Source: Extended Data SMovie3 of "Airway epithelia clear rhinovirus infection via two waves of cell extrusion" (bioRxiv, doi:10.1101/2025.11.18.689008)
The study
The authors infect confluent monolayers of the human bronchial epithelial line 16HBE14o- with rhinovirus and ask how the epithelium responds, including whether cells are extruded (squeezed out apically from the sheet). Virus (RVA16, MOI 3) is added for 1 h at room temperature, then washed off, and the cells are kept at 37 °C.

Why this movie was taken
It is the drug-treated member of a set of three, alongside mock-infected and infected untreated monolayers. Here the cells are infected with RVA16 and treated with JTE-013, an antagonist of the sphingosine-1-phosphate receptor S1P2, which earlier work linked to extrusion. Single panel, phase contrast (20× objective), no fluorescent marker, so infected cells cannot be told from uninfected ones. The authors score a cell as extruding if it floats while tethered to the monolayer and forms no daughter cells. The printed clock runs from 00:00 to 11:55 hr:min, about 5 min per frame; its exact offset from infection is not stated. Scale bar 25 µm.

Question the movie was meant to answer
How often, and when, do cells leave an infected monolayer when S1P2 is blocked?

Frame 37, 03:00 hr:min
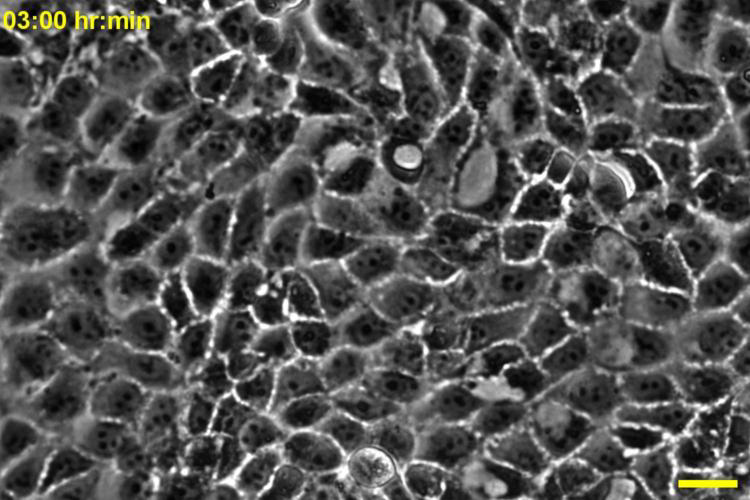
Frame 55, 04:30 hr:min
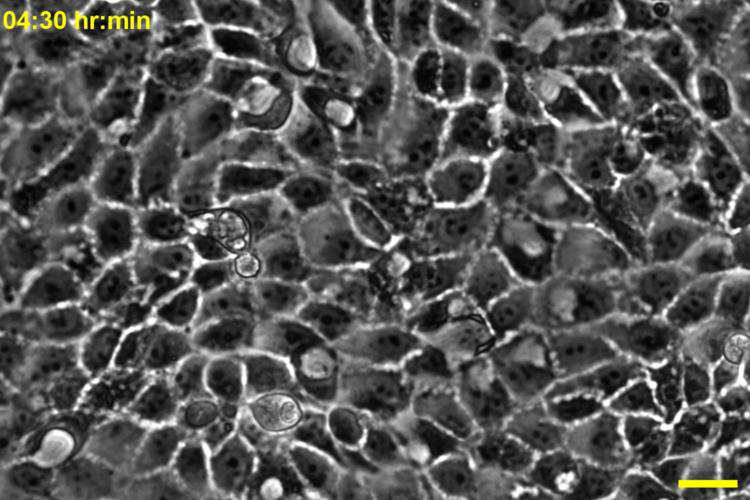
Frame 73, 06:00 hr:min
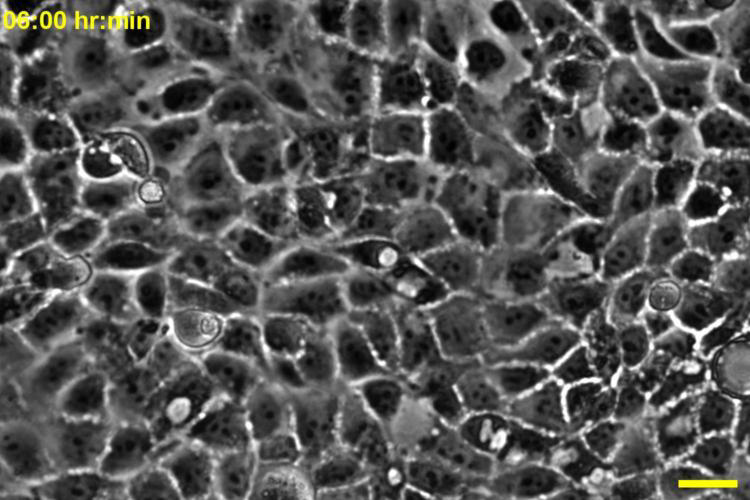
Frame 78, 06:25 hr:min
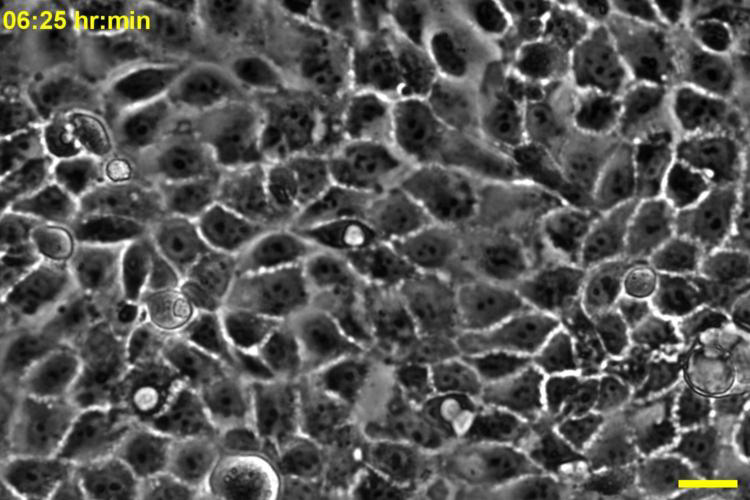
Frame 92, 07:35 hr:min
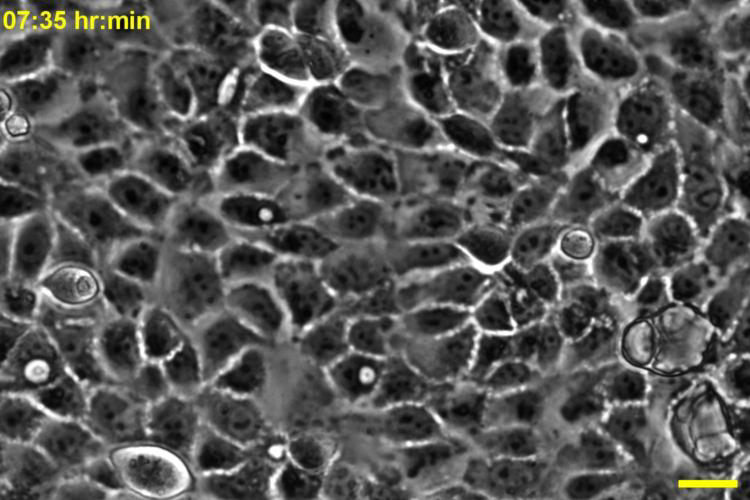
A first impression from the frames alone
Petal-like rosette forms around an undivided sac, then relaxes without ejecting it. Seen: around 04:25 to 05:05, compact, elongated, bright-edged neighbours point radially at the translucent sac. By about 05:45 to 06:05 the pattern is looser, yet the sac is still present. The later teardrop stage (07:00 to 07:45) follows. The notes do not mention this rosette. Established: neighbours elongating toward a leaving cell is typical of extrusion driven by a contractile ring. Inference: neighbours may still converge under S1P2 blockade but fail at the final squeeze or detachment. That would place the block late in extrusion rather than at its start. Passive crowding could also give petals.

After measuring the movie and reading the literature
Petals around a lingering round cell, not drug-specific
A round cell sits on the drug-treated sheet for over six hours with cell borders pointing at it, most strongly before the time claimed, but similar petals surround a dividing uninfected cell and a lingering sphere in the untreated infected film, so they do not show that the drug stops a late stage of expulsion.

The decisive tests cannot be run: the film has no actin, myosin, depth or infection marker, and there is one sac. Whether a ring forms and stalls beneath it is untested.

The sac is real. It enters at the bottom edge as a bright ball by frames 21-27, later shows an inner disc, never divides in view and exits at the left around frame 98 still moving with the sheet. It had therefore rounded up long before the claimed rosette.

The flower is only partly as described. Between 04:25 and 05:05 the neighbours are somewhat elongated, aspect ratio 1.87 against 1.62+/-0.20, but their combined radial elongation is only at the 81st percentile of 305 control positions. The upper neighbour lies along the sac. Spoke number hardly changes, 6-7 from frame 42 to 83. No peak was found in the stated window.

One result goes against a wholly dull reading. Border orientation around the sac was more radial at frames 44-52 than around any of 52 tracked control cells, and its fall by frames 54-60 was larger than in any of them. None of 17 comparison placements on other round bodies matched it. So there is an unusual radial arrangement that loosens, but about half an hour earlier than stated. It needs caution: the elongation score is ordinary then (25th and 66th percentiles), the lower edge clips part of that period, and the border measure fails to pick out an obvious rosette at the start of the film, which the elongation score does find in four of five frames.

Petals do not require the drug. In the mock film one cell rounds up among radially elongated neighbours, 86th-100th percentile in five of five sampled frames, and then divides; in the untreated infected film one small sphere keeps a ring of petals for hours, high in three of nine sampled frames. One body in each film shows that petals can occur, not how often. Their presence cannot by itself mark a failed late extrusion.

The paper reports lower extrusion under JTE-013 and radial F-actin under extruding untreated cells, and in the figures opened does not measure neighbours under the drug. Uncontracted actin rings around cells failing to extrude under JTE-013 were already shown in fixed cells. What would be new is a ring that engages and then lets go; live actin and myosin with z-stacks around many rounded cells, with and without JTE-013, would decide it.

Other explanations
1) Neighbours converge under S1P2 block and stall at the last squeeze. For: unusually radial borders at frames 44-52 which fall by 54-60 while the sac stays (52 of 52 controls). Against: not at the stated time; elongation score ordinary at that peak; sac already round; similar petals without the drug; mechanism untested. About 10%.
2) Failed mitosis as the sac's identity. For: granular bright ball like the mock mitotic cell, no division in view. Against: no DNA marker, start out of view. About 25%, compatible with the main reading.
3) Passive crowding or a local drift-related rearrangement rather than active pulling. Cannot be separated in phase contrast; included in the main reading.
4) Halo or frame-edge artefact inflating the early junction score. For: edge clipping before frame 50, disagreement with the elongation score. Against: borders visible by eye; score still high at frames 50-52, when little is clipped. About 15%.

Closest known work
Nearest: PMC4337653 (passages opened). With JTE-013 or other blockers, failed extrusions leave the dying cell in plane with an uncontracted actin ring. Same: S1P2 blocked, cell not expelled. Differs: UV-induced apoptosis, fixed cells, no time course of neighbours; the sac here is already rounded. PMC7810754 (passages opened): purse-string and radial actin cables in neighbours of normal MDCK extrusions; same radial geometry, no drug or virus. PMC11998495 (passages opened): JTE-013 reduces shedding of measles-infected airway cells. PMC13621968 (passages opened): JTE-013 reduces starvation-induced extrusion. What is left as new: one uncontrolled time course of junction orientation around one sac under JTE-013.

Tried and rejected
Random-point null for the junction score replaced by cell centres and tracked cells. First segmentation leaked into the sac halo; replaced by a fixed disc (whose positive-control block crashed and was rerun). Withdrawn from my first draft: the label 'not real', because a check shows radial order at frames 44-52 beyond all 52 controls. The junction score misses the early rosette and also scores the mock cell low (z 0.9 at frame 80, -0.6 at 90), so it cannot give rates across films. No direct literature match for phase-contrast petals.

